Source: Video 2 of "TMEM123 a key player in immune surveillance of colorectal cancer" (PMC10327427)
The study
The authors examine TMEM123, a mucin-like cell-surface protein, in human T lymphocytes from colorectal cancer patients and healthy donors, and test its part in T cell behaviour around cancer cells.

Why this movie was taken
It belongs to the live co-culture experiments. Human CD4+ or CD8+ T cells were labelled with CFSE (green, marks the T cell body) and live-stained with a Qdot705-conjugated anti-TMEM123 antibody (shown in red/orange), then added to HT-29 colorectal cancer cells grown to pre-confluency. The unlabelled cancer cells are seen only in the grey transmitted-light (DIC) image. Single merged panel, spinning disk confocal, 20x objective. The stated interval is 3 h per frame, with the whole recording given as about 2 days to 65 h; this file has 11 frames and no printed clock or scale bar. The file has no descriptive caption, so whether these are CD4+ or CD8+ cells is unsure, as is the T cell source (patient samples or activated healthy-donor blood). No silencing is mentioned for this experiment.

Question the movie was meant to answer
Where is the TMEM123 label on T cells in co-culture with cancer cells, and how do its position and the T cells change over time?

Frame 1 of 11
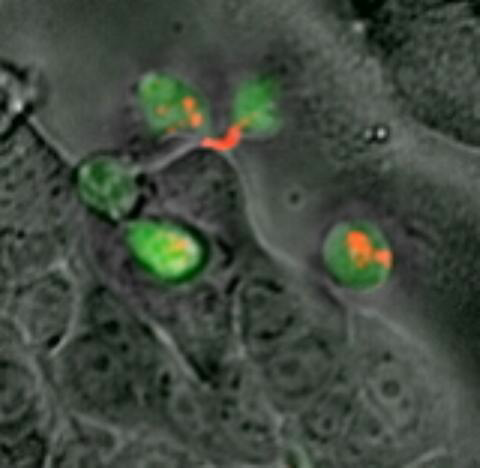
T cells rest on and beside the margin of an HT-29 colony, an epithelial sheet whose cells hold together at tight borders and expose a free edge; whether they are crawling or pausing cannot be judged yet. T cells normally crawl, polarise with a leading front and a trailing uropod, and pause where receptors or adhesion molecules engage. In other work, mucin-like proteins such as CD43 (PMC3826749) and PSGL-1 (PMC3619129) are gathered into the uropod with the help of ERM proteins; TMEM123 might be sorted the same way, which is what following its label can probe.

Five CFSE-labelled T cells are present, and TMEM123 is already strongly uneven among and within them. The cell farther along the margin carries it as one large cap reaching its edge, whereas a cell at the colony edge has scattered clumps. Between that cell and the next one, the label forms a dense curved strand along the colony edge. A labelled streak joins the strand to the base of this second T cell, so it is probably a drawn-out uropod or tether. The pear-shaped, CFSE-bright cell on the sheet is polarised, with weaker label toward its broad end; the rounded, dim cell beside it shows almost none.

Antibody crosslinking could itself cause capping or uptake, and one merged view cannot separate surface from internal label. Contact is plausible, but no killing is evident.

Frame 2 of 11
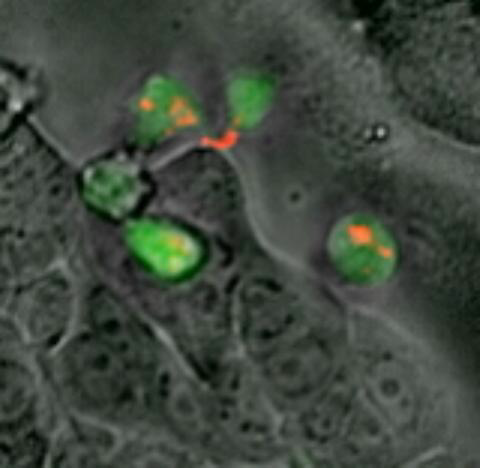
The T cells are holding their places at the colony while staying active, so they look tethered rather than freely migrating. The cell joined to the TMEM123-rich strand pulls in the bulge at its base and now tapers toward the strand. The labelled streak that reached into its body has shortened to a small spot in the neck, while the strand stays fixed on the HT-29 margin. The label thus becomes more confined to the narrow end, which suits the uropod or tether reading: actomyosin is probably pulling the body against an adhesive, TMEM123-dense rear, although a membrane remnant stuck to the colony could look similar.

The neighbouring T cell has changed shape, and its TMEM123 clumps now lie on two opposite sides. In the cell farther along the margin, the large cap has shrunk into separate patches, through cortical flow, uptake, or simply rotation out of focus. The dim cell is more angular, so its cortex is still remodelling; the pear-shaped cell barely changes.

The HT-29 sheet looks intact and almost identical, surprisingly so if a full 3 h has passed.

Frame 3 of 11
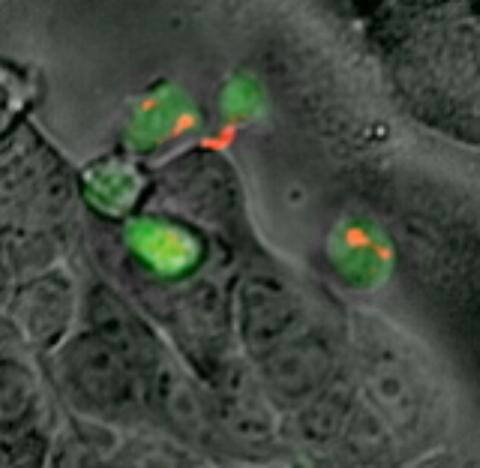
The T cells are gathering TMEM123 into fewer, denser domains while staying anchored. In the cell beside the strand-bearing one, the scattered clumps have condensed into one compact patch with a tail along the border facing the HT-29 edge; a smaller spot persists on the opposite side, near a short membrane projection. Cortical actin flow probably sweeps the mucin together there, though antibody crosslinking would also favour merging.

The strand-bearing cell has rounded up and swung slightly toward this neighbour. The strand's upper limb shifts with the body while its foot stays on the colony margin, which favours a flexible, attached tether over a shed remnant. Label also spreads thinly along the cell's base, so the two remain continuous.

The cell farther along the margin keeps its two patches, now joined by a thin bridge, so its pattern is fairly stable. The HT-29 cells keep even their fine internal texture, which again makes a 3 h gap doubtful, and show no damage.

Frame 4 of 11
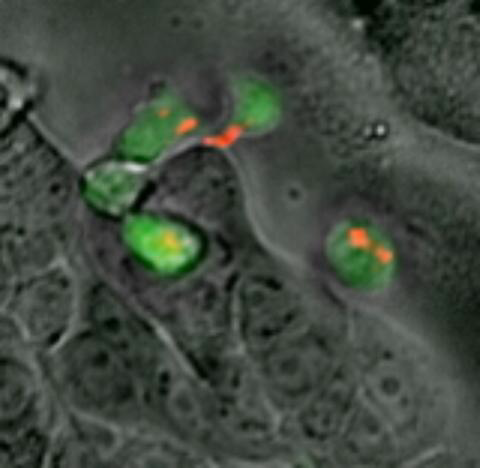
The strand-bearing T cell pivots about its anchored, TMEM123-rich rear. Its body has swung back away from its neighbour, so the earlier lean was reversible. The strand's upper limb tilts with it while the foot holds on the HT-29 margin, further support for a living tether. A pale, CFSE-poor rim on the cell's inner side may be a thin membrane veil.

The neighbouring T cell elongates along the colony edge and presses against the dim cell, whose facing border flattens. This is T cell–T cell contact, with no label gathered at it. The main TMEM123 patch hardly moves as the body shifts, so it now lies toward the opposite end, and the fainter spot has moved closer to it. Both fit rearward sorting by cortical flow, although rotation could contribute.

In the pear-shaped cell the label looks more compact; the cell farther along the margin keeps its paired patches. The HT-29 sheet remains intact.

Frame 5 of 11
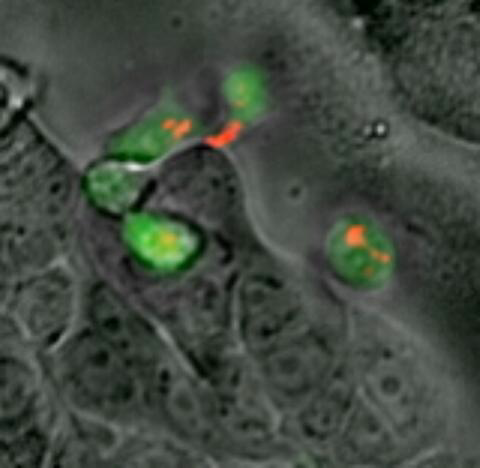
The strand-bearing T cell stretches away from its anchored rear. Its body narrows and lines up with the TMEM123-rich strand, which straightens while its foot holds on the HT-29 margin. That is what a tether under tension would do, so front-directed crawling is probably pulling against an adhesive uropod. Small, weak TMEM123 spots now appear over the body, either internalised antibody or surface clusters brought into focus, and a thin, CFSE-poor membrane flap spreads from the cell's outer base.

The neighbouring T cell flattens along the colony edge and extends a slender protrusion away from the HT-29 cells. Its fainter TMEM123 spot has now reached the main patch, continuing the convergence toward the end away from the dim cell, as rearward cortical flow would predict, although antibody crosslinking could add to it.

In the cell farther along the margin, the larger patch persists, but its partner thins and a small separate spot appears, so clustering there is not one-way. The HT-29 sheet shows no visible damage.

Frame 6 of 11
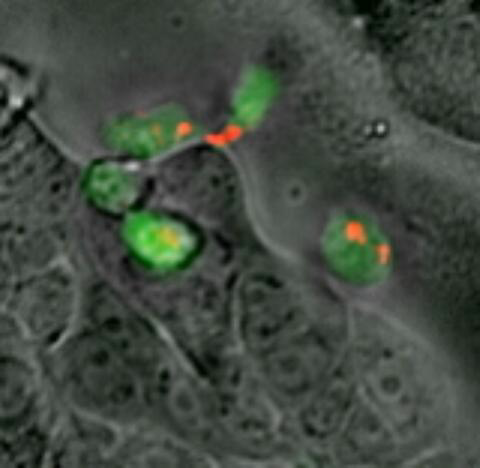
The strand-bearing T cell is now strongly polarised, with a CFSE-filled body stretched away from the colony and almost all visible TMEM123 confined to its rear. The small spots over the body are gone, so they were transient or have left focus, and the outer flap is no longer evident. The labelled rear sits lower and more bent, but its foot still holds on the HT-29 margin: the body reaches outward without breaking free, as expected if protrusion is balanced by an adhesive uropod.

The neighbouring T cell has withdrawn its slender protrusion and become a blunter oval. Its TMEM123 cluster has split into one compact spot near the end facing the strand, with fainter spots mid-body and at the outer border. The convergence I described is therefore not steady; cortical remodelling, uptake or rotation could disperse it.

In the cell farther along the margin, the patches have separated again, one at the edge. The HT-29 sheet remains intact.

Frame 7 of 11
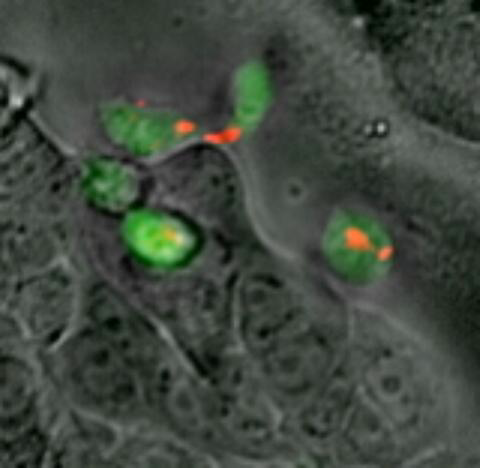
The neighbouring T cell now polarises as the strand-bearing cell has: its body broadens away from the strand and tapers toward it, with the main TMEM123 cluster in the narrow end. The mid-body spots have faded while this cluster stays bright, so the dispersal seen last time was at least partly reversed. Rearward cortical flow into a forming uropod would explain this, though without net movement the narrow end cannot be proved to be the rear. One small spot remains at the outer border, so sorting is incomplete. The border it pressed against the dim cell has rounded off, and a thin gap now parts the two, so that T cell–T cell contact was temporary.

The strand-bearing cell keeps its width but stands more upright, and its TMEM123-rich rear lies flatter along the HT-29 margin, still anchored. The two labelled ends nearly meet there, but whether they touch is unresolved.

In the cell farther along the margin, a thin bridge again links the two patches, suggesting they exchange or share a membrane domain, although focus could contribute. The dim cell's outline becomes more irregular without gaining clear label. The HT-29 sheet remains intact.

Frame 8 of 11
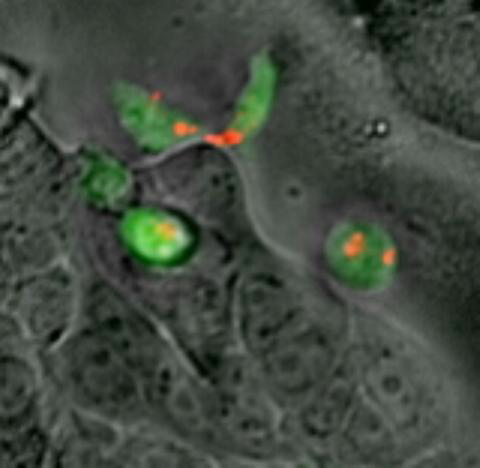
Both T cells at the colony edge now pull outward from TMEM123-rich ends that stay on nearly the same stretch of HT-29 margin. The strand-bearing cell has stretched into a slender, slightly curved body with a narrow outer tip, while its dense label holds its place at the base. The neighbouring cell swings its broad, label-poor end away from the colony and the dim cell, widening the gap between them; its main cluster barely moves and gains a small extension toward the strand. Pivoting about a fixed labelled end supports an adhesive uropod in this cell too, though direct contact between the two labelled ends remains unresolved.

Rearward sorting is still incomplete: faint TMEM123 spots reappear over the strand-bearing body, and the neighbour keeps its outer-border spot. A faint CFSE extension past the strand along the margin may be a small basal protrusion.

The cell farther along the margin loses its bridge again, so that link comes and goes, perhaps with focus. The dim cell keeps its size but loses its smooth, rounded outline and sends ragged projections toward the colony edge, so it is probably starting to spread. The HT-29 sheet remains intact.

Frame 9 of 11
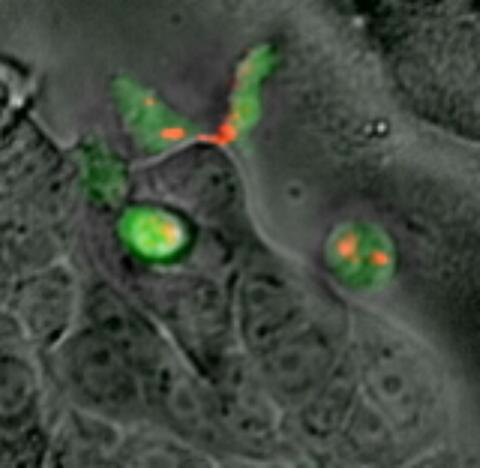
The strand-bearing T cell is redistributing TMEM123 beyond its rear as its anchor starts to creep toward the neighbour. Its body lengthens into a sinuous shape, and label now runs from the base up the side facing its neighbour, with weak patches almost to the outer tip. The dense mass moves up into the neck, leaving a thin labelled foot on the HT-29 margin whose tip has advanced by about a tenth of a T cell's width. Weaker rearward sorting could let clusters spread along the cortex, although a twist of the body could bring an existing labelled side into view. The strict rear confinement in frame 6 was therefore temporary.

The neighbouring T cell becomes more triangular. Its main cluster fuses with its small extension into one oblong patch and shifts back from the narrow end, whose CFSE-filled tip still points at the strand's foot. This weakens my suggestion that the cluster itself marks an adhesive anchor there; contact remains unresolved.

In the cell farther along the margin, the edge patch moves inward, by uptake, surface flow or rotation. The dim cell lengthens toward the colony edge with a ragged outline, as a spreading or crawling cell would, and the HT-29 sheet remains intact.

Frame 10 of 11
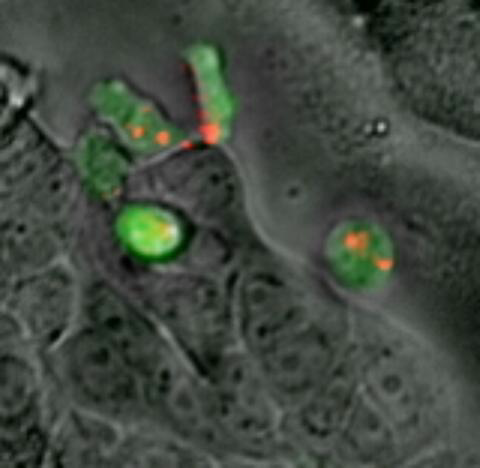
The strand-bearing T cell is sliding its anchor. Its dense TMEM123-rich base has moved along the HT-29 margin toward the neighbour by about a third of a rounded T cell's width, and the continuous labelled foot is now broken, with a small spot at the neighbour's narrow tip. This spot lies beyond where the foot ended before, so it was not simply left behind: the foot may have advanced and thinned, a shed fragment may have been dragged or picked up, or the spot may be the neighbour's own label. In other T cells, a rear that cannot release its LFA-1 adhesions draws out thin extensions that can finally rupture (PMC2994845), which could apply here. The body swings over and leans toward the neighbour, keeping TMEM123 along that side. Part of this label lies just outside the CFSE-filled body, fitting surface membrane, although movement between channel exposures could offset it.

The neighbour elongates and swings back as the dim cell moves up toward it, nearly closing their gap, while its oblong cluster separates into two, so clustering is again reversible. The dim cell becomes smoother and shows faint TMEM123 spots at its end nearest the pear-shaped cell, the end away from its movement.

In the cell farther along the margin, one patch returns to the edge, making uptake a less likely reason for its earlier inward shift. The HT-29 sheet remains intact.

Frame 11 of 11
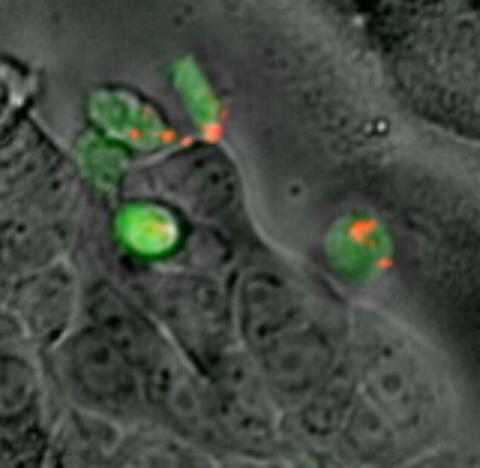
The strand-bearing T cell keeps its hold on the colony with a compact TMEM123-rich base. That base stays close to the same point on the HT-29 margin while the body shortens and tilts further toward the neighbour, so the sliding I described last time did not lead to release. The long labelled side is gone and small spots now flank the opposite side near the base. The base does not visibly gain what the side lost, and the cell shows its least label of the movie, so shedding, uptake or a twist out of focus explains this better than flow back to the rear; movement between exposures remains possible.

The detached TMEM123 spot also holds its place as the neighbour shortens against the dim cell, closing their gap. The neighbour's clusters now line up toward that spot, but transfer is unproven, and no label gathers where the two T cells meet.

In the cell farther along the margin, label nearest the centre merges into a larger patch, while the edge patch stays put as the body shifts and so reaches the CFSE boundary, consistent with surface label. The pear-shaped cell has glided slowly and rounded up over the movie, its weak label staying toward the trailing half. Across the movie, TMEM123 clustering is mobile and reversible, persistently strongest at one anchored rear, with no visible HT-29 killing.

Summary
T cells move by pushing out a front while actomyosin flow carries some surface proteins to the rear, the uropod. Here they remodel continually but stay on or beside an HT-29 colony that remains intact. At the stated 3 h interval the movie spans a nominal 0–30 h, short of the stated 2 days to 65 h, and the nearly static colony makes this timing doubtful.

At nominal 0 h (frame 1), one T cell is joined to a TMEM123-rich strand on the colony margin. From 6 to 12 h (frames 3–5), its body pivots and stretches while the strand's foot holds. By 15 h (frame 6), the label is almost confined to that end. At 24 h (frame 9), it spreads up one side of the body as the foot begins to creep. At 27 h (frame 10), the base slides about a third of a rounded T cell's width toward the neighbour, with a separate spot beyond it; by 30 h (frame 11), the side label is gone and a smaller, compact base remains. The neighbour presses against the dim T cell (frames 4–6), swings away (frames 7–9) and returns (frames 10–11), while its clusters merge, split and realign. The dim cell turns from round to spread and moves toward the colony edge, and the pear-shaped cell glides slowly and rounds up. The cell farther along the margin keeps one or two shifting patches, and no killing is visible.

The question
TMEM123 is uneven on these T cells, lying in caps, patches and one dense strand. Its strongest concentration is at the narrow, colony-anchored end of one polarised cell throughout, most strictly in frames 6–7, probably a uropod. The pear-shaped cell, which shows slow net movement, also carries its weak label toward its trailing half. Clusters merge, split and spread reversibly (frames 3–6 and 9–11), while the cells stretch, pivot and contact each other. No label gathers where the neighbour presses on the dim cell (frames 4–6, 10 and 11).

The movie answers the question partly. It shows position and change, but only five cells, without a uropod marker, surface-versus-internal separation, control antibody or confirmed timing. It cannot show that TMEM123 causes anchoring or behaviour toward cancer cells. In a companion movie (Video 1), a T cell not visibly touching any cancer cell also keeps its label at one end, so this polarity probably does not need cancer-cell contact.

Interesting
First, the TMEM123-rich end acts as a pivot while the body swings and stretches (frames 4–8), before sliding (frames 9–10). In other T cells, rears that cannot release LFA-1 adhesions become elongated and stay attached (PMC2994845), so TMEM123 may mark, or help form, such an adhesive rear. I am moderately sure of the anchoring and unsure of TMEM123's role. Imaging with ERM, CD43 and LFA-1 markers, TMEM123 silencing and non-crosslinking Fab labelling would test this.

Second, the labelled ends of the two edge T cells face each other at close range (frames 6–9), and a TMEM123 spot then sits between them (frames 10–11), beyond where the foot had ended. It could be shed membrane, a very thin tether, the neighbour's own label, or part of a T cell–T cell contact made end to end. A companion movie (Video 3) also shows T cells with labelled narrow ends facing each other, so the tether may hold another T cell as much as the colony. Confidence is low. A membrane dye, two differently labelled T cell populations and z-stacks would distinguish these.

Third, HT-29 borders and even fine internal texture barely change, the colony edge shifts by less than a tenth of a T cell's width, and no division is seen over a stated 30 h. Companion Video 1 is just as static, whereas in Video 3, a different preparation with its own clock, T cells are largely rearranged within 10 min. The true interval is probably much shorter than 3 h, though arrested or stressed cancer cells could also look static. I am fairly sure of the mismatch but not its cause; acquisition metadata, viability dye and cancer-only controls would settle it.

